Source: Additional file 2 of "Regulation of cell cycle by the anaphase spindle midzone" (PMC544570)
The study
The authors cut dividing NRK-52E cells (normal rat kidney epithelial cells) in two with a fine glass fibre on a micromanipulator, at anaphase or at telophase. Depending on where the cut falls, the spindle midzone or midbody stays with only one of the two daughters. They then follow both daughters by long time-lapse recording and ask whether these structures matter for the following cell cycle.

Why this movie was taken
It is the telophase case. One cell was severed so that one daughter kept the midbody and the other did not. No drug or fluorescent marker is mentioned for this movie; the images are greyscale transmitted light, apparently phase contrast. Single panel, with neighbouring uncut cells in view. In the first frame an arrow labelled "Cut" marks the cutting site and a clock reads 00:00, probably hours:minutes since the cut. The clock is not visible in the last frame. The caption does not say which daughter has the midbody. Frame interval and scale are not stated.

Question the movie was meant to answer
Does having or lacking the midbody make any difference to how a daughter cell progresses through the following interphase, and if so, what difference?

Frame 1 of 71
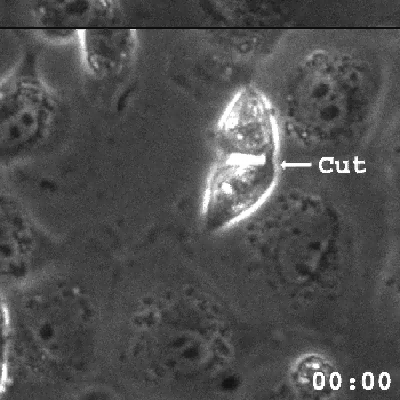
An NRK kidney epithelial cell is finishing division, and its two daughters lie end to end across the cleavage plane. In telophase the furrow has squeezed the spindle midzone into the midbody, a compact bundle of antiparallel microtubules loaded with cytokinesis regulators such as Aurora B, kinesins and centralspindlin. Normally a thin bridge holds the daughters together around it until abscission, while they flatten, rebuild their nuclei and enter G1. Here the glass fibre replaces abscission and leaves the midbody with only one sister. Since the sisters share a history and a dish, any later difference in spreading, survival or entry into the next mitosis could point to the midbody, though unequal cut damage or cytoplasm could also produce one.

At time zero both daughters are still thick and only partly respread, with bright phase edges and tapered outer ends. Neither shows the clear nucleus with dark nucleoli seen in the flat interphase neighbours, which fits nuclei still reforming. The bright bar between them lies at the division plane near the arrow; it may be the cleft or a drawn cut mark, so it does not prove complete separation. The midbody is not resolved, so I cannot tell which daughter holds it. The uncut neighbours provide a reference for normal cycling.

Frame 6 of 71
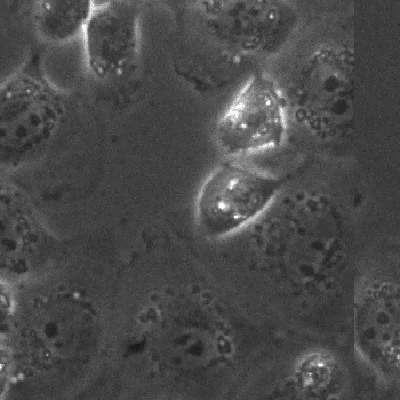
Both daughters have come through the cut as separate, intact cells and are starting to flatten. Each now has its own phase-bright margin facing the cleavage plane, with a thin, flat sheet between them, probably a lamella spreading from one or both daughters into the gap, though it could belong to a neighbour. Neither has swollen, blebbed or collapsed, so any membrane wound has probably resealed; in other cells, calcium entry triggers this through vesicle fusion.

The edges are dimmer than before, as expected when mitotic rounding relaxes, with Rho-driven cortical tension falling and adhesions and Rac-driven protrusion returning. The sister nearer the lower neighbour keeps a pointed corner toward it. Granules remain crowded in both, and neither nucleus is yet clearly outlined, which fits early G1.

The bar at the division plane vanished with the label, so it was more likely a drawn mark or the fibre than a cleft. The midbody is still unresolved, and the sisters look alike so far. Without a clock, I cannot give a spreading rate.

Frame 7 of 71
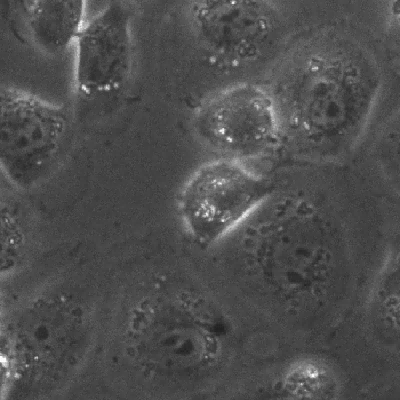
The daughter farther from the lower neighbour is now flattening faster than its sister. It has changed from a tall, angular wedge to a low oval, and its bright rim at the cleavage plane has almost gone, leaving a strong edge mainly beside its right-hand neighbour. Its cortex is probably relaxing while new adhesions and actin protrusion spread it. Its granules now ring a smoother central area, probably the re-expanding nucleus pushing organelles aside, though nucleoli are not yet clear.

The sister is also broadening, and its few bright clumps have become clusters of finer granules, but it keeps sharp margins, especially against the lower neighbour, so it is still thicker there. This is the first difference between the sisters, but it concerns spreading, not cell-cycle progress. Unequal contacts or cut damage could explain it as well as the midbody, whose owner remains unknown. Both look viable. Neighbours' granules and nucleoli have also rearranged, suggesting an appreciable time gap between these frames.

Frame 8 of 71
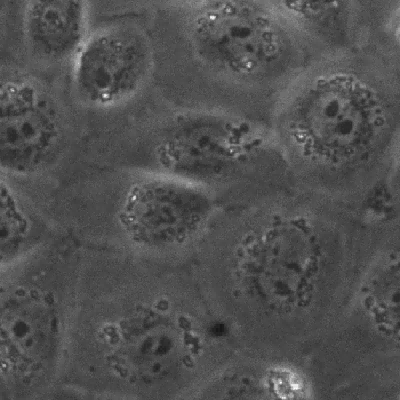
Both daughters have now settled into interphase, so losing the midbody has not stopped either from spreading or rebuilding a nucleus. The upper daughter is thin and elongated, with dark nucleoli in a central nuclear area and granules gathered toward its two ends. Nucleoli re-form as falling CDK1 activity lets RNA polymerase I resume transcribing ribosomal genes, but their presence cannot separate G1 from S or G2.

The lower daughter has flattened too and moved away from the lower neighbour, losing the sharp margin there. A halo now marks its side facing its sister, so that edge is probably still thick or abuts her. Its granules ring and overlie the nucleus, leaving its nucleoli less distinct. The spreading lag has therefore narrowed, making it weak evidence for a midbody effect.

The neighbours have also shifted and reorganised, so this interval was probably long. Neither daughter shows mitotic rounding, and the midbody's owner remains unknown.

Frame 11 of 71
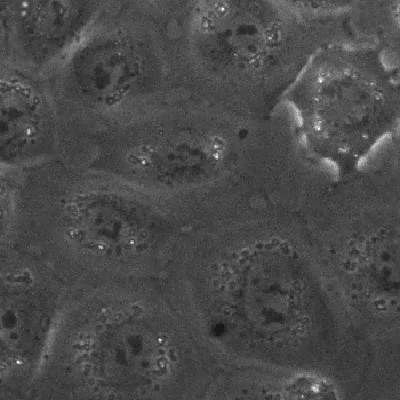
Both daughters remain in interphase, and the lower one has caught up with her sister. Her edge facing the sister has lost its halo, her body has flattened, and dark nucleoli now show inside a ring of granules. This fits full respreading, with small nucleolar bodies probably fusing as ribosomal transcription continues. The upper daughter stays elongated, with nucleoli centrally and granules at both ends. They have shifted in the same direction while remaining neighbours, so both are motile, and neither is rounding. The early spreading lag was therefore transient and gives no evidence of a midbody effect.

The abrupt event is in the uncut neighbour beside the upper daughter, which is probably in mitosis. Her nucleoli first break into a dark, irregular mass, then her margin pulls in and large, smooth bulges appear around it, leaving a scalloped outline. Rising CDK1 activity would explain both, dispersing nucleoli and loosening adhesions. The bulges alone would also suit injury, but a plainly anaphase NRK cell in the companion anaphase-cut movie carries similar ones at her edges. Her nuclear area is now clearer in the middle with darker patches on opposite sides, possibly separating chromosomes, though the contrast is too low to be sure.

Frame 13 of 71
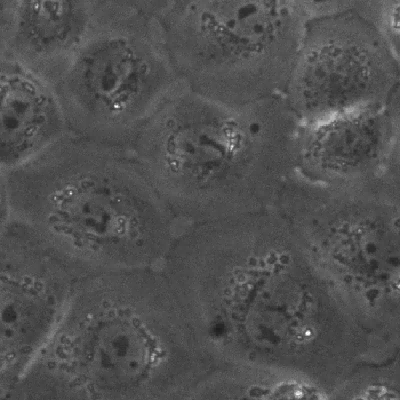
The uncut neighbour has completed a normal division. CDK1 activity shuts down ribosomal transcription and disperses nucleoli while the cell loosens its adhesions, which accounts for the fading nucleoli and retracting margin seen before. The scalloped outline was probably that margin pulling in between remaining attachments, and the cell stayed fairly flat throughout. A thick, bright ridge then appeared across it, and now two granule-filled daughters flank a bright boundary, both already flattening but without distinct nucleoli, as in early G1. Chromosome segregation itself was not clearly resolved. Passing from a retracted mitotic cell to two flattening daughters within two frames fits gaps of around ten minutes between frames. The neighbour also shows that these conditions permit division.

Both severed daughters remain in interphase. The upper one has become less elongated, with a long, branched dark nucleolar body that probably reflects nucleoli merging; the lower one keeps its compact nucleoli. They have moved slightly apart, and neither is preparing visibly for mitosis, so there is still no midbody-related difference.

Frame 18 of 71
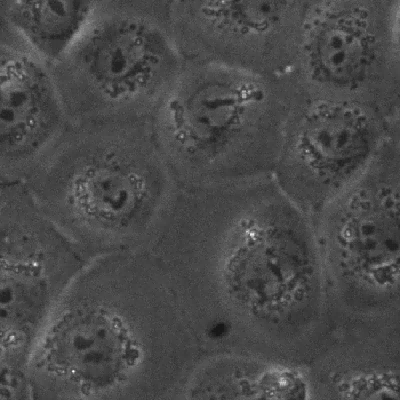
The naturally divided neighbour now shows what an uncut exit from mitosis looks like in this dish. Its two daughters first lose the bright boundary between them as they flatten and draw apart. Small, faint nucleoli then appear and resolve into a few large, dark bodies inside a clear nucleus ringed by granules. This order fits ribosomal transcription restarting at several gene clusters, with the growing nucleoli probably fusing. Abscission itself is not resolved. The severed daughters went through a similar sequence, so cutting did not obviously derail nuclear rebuilding, though without a clock I cannot compare the rates.

Both severed daughters remain flat and in interphase. The upper one's branched nucleolar body is now a straighter bar within a smooth nuclear outline, and the lower one's granules have closed into a tighter ring around her nucleus. Their sliding and changing margins fit ordinary movement within an epithelial sheet. Neither retracts or loses its nucleoli as the neighbour did before dividing, so there is still no visible midbody-related difference.

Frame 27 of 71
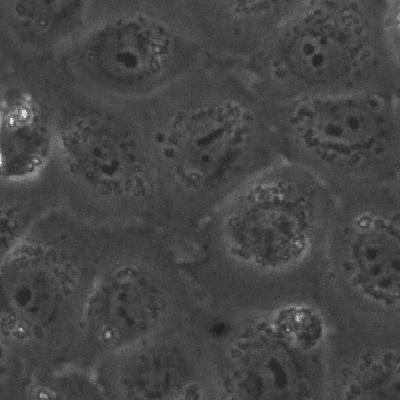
Both severed daughters stay in interphase while uncut cells around them cycle. The upper one keeps its rod-shaped nucleolus and the lower one her curved body with a smaller companion, so both probably still transcribe ribosomal genes and neither has begun mitotic nucleolar disassembly. They have moved closer together, and the lower one's tight granule ring has loosened. There is still no midbody-related difference.

An uncut cell farther below the lower daughter has divided. Its nucleoli faded, a dark, irregular band, probably condensed chromosomes, appeared between granule clusters, then bright ridges and a boundary crossed it. Its two daughters are already flat, the clearer one with small new nucleoli. The original lower neighbour, which lay against the lower daughter just after the cut and now sits below the upper one, is probably next: its nucleoli have dissolved into a mottled nucleus and its margin has thickened. A cell at the left edge has also rounded, from mitosis or injury.

These neighbours started at unknown cycle stages, so dividing first does not show that the severed daughters are delayed.

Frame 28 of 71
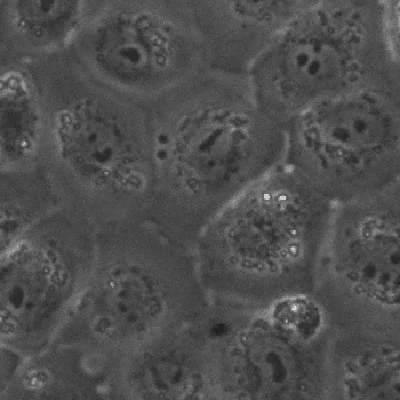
Both severed daughters are still in interphase. The upper one keeps her rod-shaped nucleolus and the lower one her curved body with its small companion, so neither shows the nucleolar breakdown that preceded division in the neighbours. Their granules look crisper, but that is probably mostly a focus change. The two dark round bodies on the upper daughter's side facing her sister were there before and are probably vesicles or droplets; nothing identifies them as a midbody remnant.

The uncut cell beside the upper daughter has not divided yet. It still has a mottled nucleus without distinct nucleoli, and its outline is now angular, with bright ridges between anchored corners. This suggests cortical tension pulling between persistent adhesions as it probably continues into mitosis, though I see no metaphase plate.

The cell at the left edge has lost most of its lower bright rim and lengthened. This respreading makes mitotic exit or recovery likelier than progressive injury, but its nucleus is unclear.

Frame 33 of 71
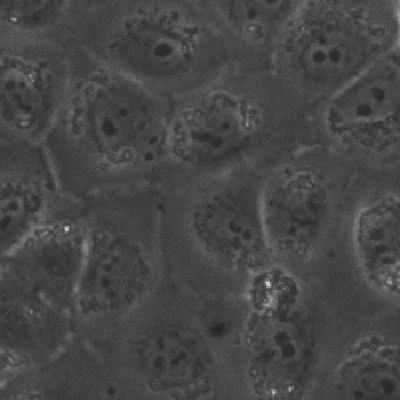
The uncut cell beside the upper severed daughter has divided, confirming that its mottled nucleus was mitotic. It split soon after the last note into two granular daughters with hazy nuclei; a bright boundary then sharpened between them as they flattened and nucleoli reappeared. Another uncut cell, at the lower left, followed: its large nucleolus faded, a dark irregular band of probable condensed chromosomes appeared, and that band has now given way to two separate dark areas, probably segregating nuclei. The left-edge cell has flattened and regained nucleoli, so it was not dying.

Both severed daughters remain in interphase. The upper one's rod-shaped nucleolus has turned, probably with her nucleus, and the other keeps her large nucleolus and small companion. A bright contact edge now separates them, and the two dark round bodies lie on the other sister's side, so my assigning them to the upper daughter was doubtful. Neighbours cycling first still does not show a midbody effect.

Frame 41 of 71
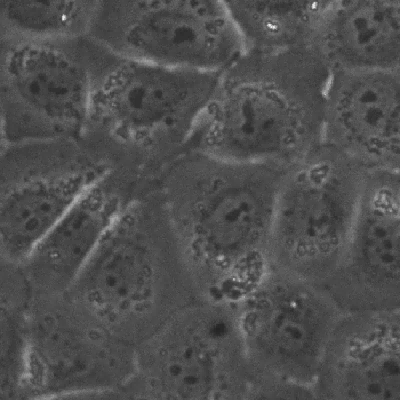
The uncut cells keep dividing around the severed daughters. The lower-left cell has completed mitosis: its two dark areas became separate daughters with small new nucleoli. One is wedged as a narrow strip between two flat cells, and her bright, straight borders probably mark crowded, raised margins. The lower-right cell followed. Its large nucleoli dissolved, a dark compact band of probable condensed chromosomes appeared briefly, and a narrow waist then parted it from a second, dark cell body mostly hidden at the lower edge. The visible daughter has re-formed a nucleus with small nucleoli. A rounded, granule-packed body that rested on this cell has meanwhile collapsed into a flat cluster of granules at the border with the cell above, possibly a dying cell or debris being taken up.

Both severed daughters stay flat and interphase. The rod-shaped nucleolus has turned upright beside its smaller companion, and the sister keeps one large nucleolus and one small one. Neither shows nucleolar breakdown, so the pair still matches. Their nuclei have moved slightly apart, and a thick bright ridge now lies between them, probably a ruffled or lifted margin as the sheet shifts. Crowding can slow G1 exit in other epithelia, but it would act on both sisters here.

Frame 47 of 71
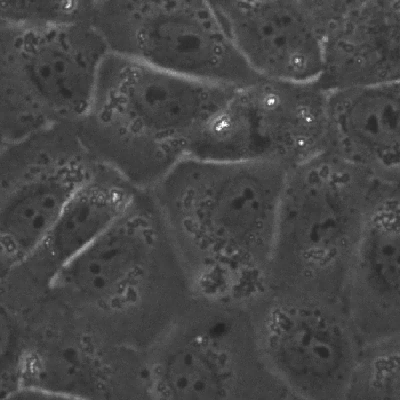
The severed daughter with the rod-shaped nucleolus has entered mitosis, the first cell-cycle difference between the sisters. Her nucleolus stayed crisp for the first half of this interval, then thinned and faded, and her nucleus became a dark, mottled patch. That patch has now given way to an upright dark band, probably condensed chromosomes gathering at a metaphase plate. Rising CDK1 activity would explain the sequence, shutting down ribosomal transcription and then condensing the chromosomes. Her granules have drawn into a few very bright clusters around the band, as expected if she is thickening, although she has not fully rounded and no anaphase is visible.

Her sister remains in interphase, with her large nucleolus and small companion still distinct. Telophase cutting therefore did not prevent at least one daughter from completing interphase. A midbody effect is not yet shown: its owner is unknown, uncut sisters often differ somewhat in timing, and this lag may prove brief.

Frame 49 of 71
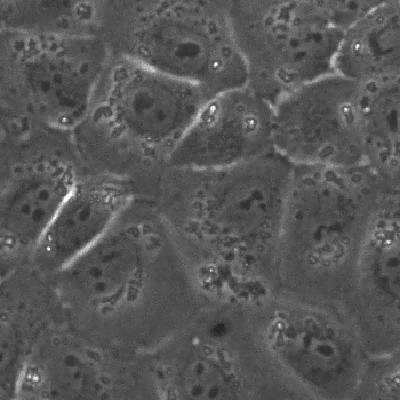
The severed daughter with the rod-shaped nucleolus has now divided, so whether or not she kept the midbody, she completed interphase and built a working bipolar spindle. Her metaphase band first split into two parallel dark bands flanking a clearer zone, which is anaphase, as cohesin cleavage lets the spindle pull sister chromatids apart. Two lobes then replaced them, pinched from both sides at a narrow waist, as expected from a contractile actomyosin ring. Each lobe holds a hazy, mottled area without dark bands or distinct nucleoli, fitting telophase chromatin decondensing. A fine bridge may remain; no new midbody is resolved.

Her sister has not divided. Her large nucleolus and small companion stand out as clearly as before inside a smooth nuclear outline, so she shows no sign of prophase yet. The sisters are now out of step, but how far depends on when she follows, and a modest lag would lie within the range normal sisters can show.

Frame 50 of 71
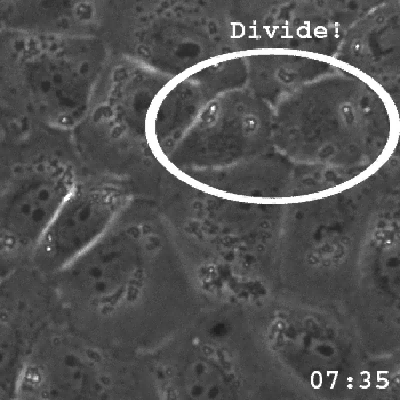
The cells have not moved on: every granule, margin and nuclear patch matches the last frame, so this is the same moment held while the authors label it. They mark the pinched pair "Divide!", supporting its reading as a severed daughter in late mitosis. They do not say whether she had the midbody.

The new information is the clock, 07:35. In the companion anaphase-cut movie the same style of clock reads 11:23 at a division the authors describe as 11 h 23 min after surgery, so these are hours and minutes since the cut. She therefore crossed G1, S and G2 in a little over seven hours, faster than either daughter in that companion movie, whose labelled divisions fall at 11 h 23 min and 23 h 08 min. Leaving out the held opening image, frames are on average just over ten minutes apart, and metaphase plate to telophase took about twenty minutes. Her sister's eventual division or arrest remains the informative comparison.

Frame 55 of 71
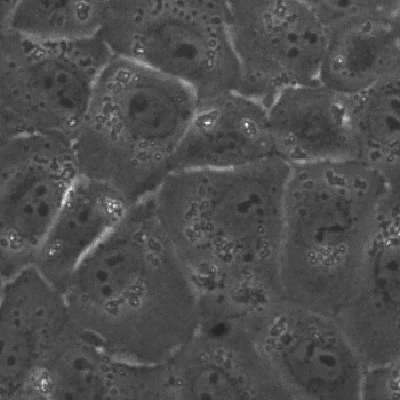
The first severed daughter's division is succeeding. Her two progeny have changed from rounded lobes to flatter, angular cells that fit back against their neighbours, as expected when mitotic cortical tension falls and adhesions re-form. A sharp notch still marks the old furrow on one side. Both nuclei remain hazy, with only faint mottling and no distinct nucleoli, so they are probably in very early G1. Abscission is not resolved.

Her sister, the cell beside them, has not divided. Her dark nucleolus and small companion persist inside a round, smooth nucleus. Her margin has become bright and angular, as in the uncut neighbour before its division, so she may be in late G2, though crowding could also raise that edge.

An uncut cell near the upper right is leaving mitosis: the curved dark band seen at the last moment, probably chromosomes on the spindle, has become a compact, mottled nucleus. Followed back through the sheet, she appears to be a daughter of the neighbour that divided early in the movie, roughly six and a half hours ago. If so, an uncut cell here cycles about as fast as the first severed daughter. The sisters still differ only in timing.

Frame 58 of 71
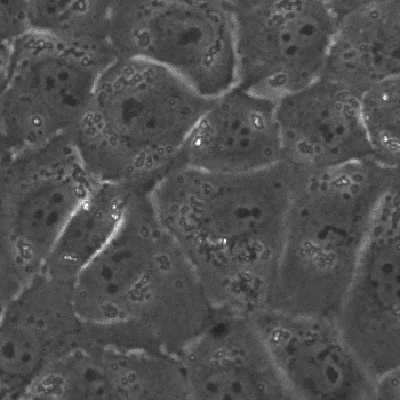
The first severed daughter's progeny have rebuilt interphase nuclei, so her division yielded two viable-looking cells. Their hazy nuclei gained faint dark spots early in the interval, and each now holds several discrete nucleoli. This fits early G1, with ribosomal genes probably being transcribed again at separate sites before the nucleoli fuse. Both cells have flattened further, and the notch at the old furrow is no longer obvious.

Her sister still has not divided. Her broad nucleolus and small companion persist, without condensed chromosomes. Her angular margin has become rounder and lost much of its bright edge on one side, while the cell above has pushed a rounded lobe alongside her. Shifting contacts can explain that margin, so it cannot tell whether she is in late G2. She trails her sister by about three quarters of an hour so far, still only a timing difference.

The uncut cell near the upper right has also returned to interphase: her compact nucleus broke into many small specks, then a few distinct nucleoli, in step with the severed daughter's progeny.

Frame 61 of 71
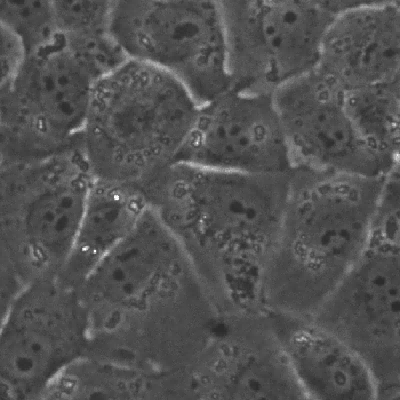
The second severed daughter now appears to be entering mitosis. Her broad nucleolus and small companion stayed distinct for most of this interval, then broke up quickly at the end, leaving a mottled nucleus of small dark specks. The crisp nucleoli of her neighbours make a focus shift unlikely. This matches the start of her sister's division and fits prophase: rising CDK1 activity probably shuts down ribosomal transcription and disperses the nucleolus while chromatin condenses. Her granules now ring the nucleus and her outline is rounder, but no metaphase plate is visible yet.

If she divides, both daughters will have completed interphase, arguing that the midbody is not required. Her nucleolus broke up roughly an hour and three quarters after her sister's, a lag that ordinary variation could explain. The sister's two progeny keep several discrete nucleoli, consistent with continuing interphase.

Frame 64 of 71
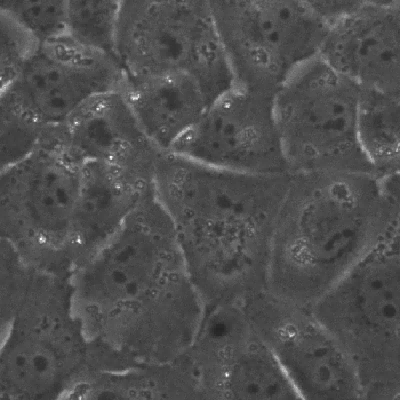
The second severed daughter, following the identification used so far, has now divided, so both halves of the cut cell have completed interphase and mitosis. Her mottled prophase nucleus first lost its remaining structure while her margin thickened and brightened. A dark band flanked by clear zones then appeared, most likely chromosomes at a metaphase plate with organelles excluded by the spindle. Now a bright boundary separates two cells, each with granules and a compact dark nuclear mass without distinct nucleoli, fitting telophase or very early G1. Anaphase and furrowing fell between frames. This confirms the prophase call in the last note.

Since the cut left one daughter without the midbody, its absence did not block G1, S phase, mitotic entry or furrowing, whichever daughter lacked it. The second divided roughly an hour and three quarters after the first. That lag could be ordinary sister variation, though one pair cannot exclude a modest timing effect.

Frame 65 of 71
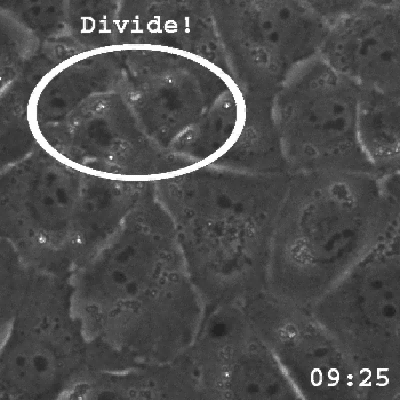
The cells have not moved on: each nucleus, granule and margin matches the last frame, so this is the same moment held for labelling. The authors circle the pair with compact dark nuclear masses on either side of a bright boundary and mark it "Divide!", which supports identifying these cells as progeny of the second severed daughter.

The clock reads 09:25, against 07:35 when her sister was marked, so the labelled divisions are 1 h 50 min apart. Uncut sister cells in other cultures differ this much: in a leukaemia line with a cycle of about 20 h, sisters' cycle times differed by 2.3 h on average (PMC6303304). Chance differences in inherited regulators and in the timing of S-phase entry probably cause such gaps.

Both daughters thus completed interphase and divided, so the midbody was not required here. Because its owner remains unlabelled, the lag cannot be assigned to its presence or absence.

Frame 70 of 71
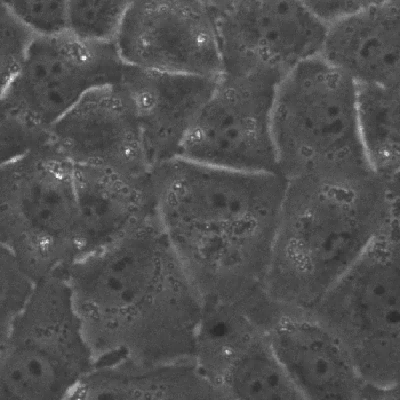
The second severed daughter's progeny are leaving mitosis and respreading, so her division is holding. The compact dark nuclear masses have given way to broad, hazy areas without distinct nucleoli, as expected when CDK1 activity falls, chromatin decondenses and nuclei re-expand before large nucleoli return. The boundary between the two cells has faded except at its lower end, while one keeps a bright edge against her upper-left neighbour, probably still raised there. Neither progeny cell looks swollen or merged with the other, though abscission is not resolved.

The first daughter's progeny, the next two cells along the same row, have several distinct nucleoli each and look like ordinary interphase cells. The flat pair below the new cells is uncut.

Both halves of the cut cell have therefore completed a cycle and produced two viable-looking cells each. As one of them lacked the midbody, it is evidently dispensable for interphase progression, mitotic entry and furrowing here. With one pair, an unlabelled owner and no later generation followed, a modest effect on timing remains untested.

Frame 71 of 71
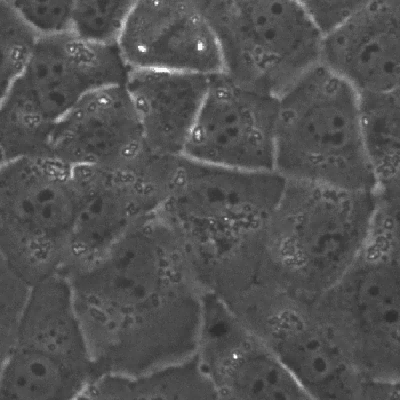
The second severed daughter's progeny are moving into early G1. Their hazy nuclei now contain several small, faint dark spots, probably new nucleoli forming as ribosomal transcription restarts. Sharper focus may help reveal them, but neighbours' nucleoli were already visible when these nuclei looked blank. The boundary between the two cells, which had faded along much of its length, is bright again along its upper part, so they remain distinct, although abscission is still unresolved. The first daughter's progeny, beside them in the same row, keep clear nucleoli and stay in interphase.

The uncut cell above the second daughter's progeny has raised bright margins, and its hazy nucleus has given way to a dark oblique band, probably a metaphase plate. Conditions therefore still support division.

Both severed daughters have thus yielded two interphase-like cells. The midbody was not required for completing the cycle or re-forming nuclei afterwards; whether it subtly affects timing cannot be judged from this pair.

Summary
After telophase, sister cells flatten, rebuild nuclei and nucleoli in G1, replicate DNA and re-enter mitosis. Here a glass fibre separated the sisters at 00:00, leaving the midbody with one. Both resealed, spread and had nucleoli by about frames 8–11, within roughly the first hour, the upper one slightly sooner. Both then stayed in interphase, moving within the epithelial sheet, while uncut neighbours divided from frames 12–13 onward.

The first severed daughter lost her nucleolus and formed a probable metaphase plate by frame 47, then divided at 07:35 (frames 49–50). The second kept a distinct nucleolus until frame 60, lost it at frame 61 and divided at 09:25 (frames 64–65). The clock counts hours and minutes, so the gap is 1 h 50 min; the two labelled images and the opening one are held for five or six frames, and other frames are ten to eleven minutes apart. The first daughter's progeny regained several nucleoli by frame 58; the second's showed faint new ones at frame 71. Condensation and nucleolar loss imply rising CDK1 activity, and flattening with nucleolar return its fall; neither activity nor S phase was measured.

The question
The movie answers this partly. It clearly shows that both severed daughters completed interphase and divided (frames 49–50 and 64–65), and their progeny re-formed interphase-like nuclei (frames 58 and 71). Given the authors' statement that one lacked the midbody, which I never resolved, a midbody is not required for interphase progression, mitotic entry or furrowing after a telophase cut. The one difference, 1 h 50 min in division time, cannot be assigned to having or lacking it: the owner is unlabelled, there is one pair, and uncut sisters elsewhere differ by this much (2.3 h on average in a leukaemia line, PMC6303304). A modest effect stays open, since midbodies taken up by HeLa cells can promote proliferation (PMC6639393). This movie does not test removal of the midzone at anaphase; in the companion movie that does, the labelled divisions are 11 h 45 min apart, a far larger gap.

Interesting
1. The daughter that flattened first (frame 7) also divided first. Earlier adhesion may advance G1, or unequal cut damage or cytoplasm may slow both steps. Confidence is low, from one pair. Test: correlate spreading with S-phase entry, using PCNA or FUCCI reporters, in many cut and uncut sister pairs.

2. Cutting did not obviously slow the cycle. An uncut neighbour divided at frame 12, and one of her daughters appears to pass through mitosis again at frames 47–55, about six and a half hours later, close to the first severed daughter's 7 h 35 min. A brief G1 is possible. Confidence is moderate, because this is one uncut cell followed near the edge of the field. Test: measure division-to-division times in many uncut cells of the same dish, with S-phase reporters.

3. Cells divide without fully rounding: a neighbour retracts to a scalloped outline (frame 11), then divides (frames 12–13), and another stays angular around a probable metaphase plate (frame 71). Retained adhesions may anchor mitotic cells in the sheet; in other cells mitosis weakens matrix adhesion but strengthens adhesion to neighbours (PMC10104879). I am fairly confident of the shape, less so of the cause. Test: image integrin and cadherin reporters through mitosis, disrupting each adhesion separately.

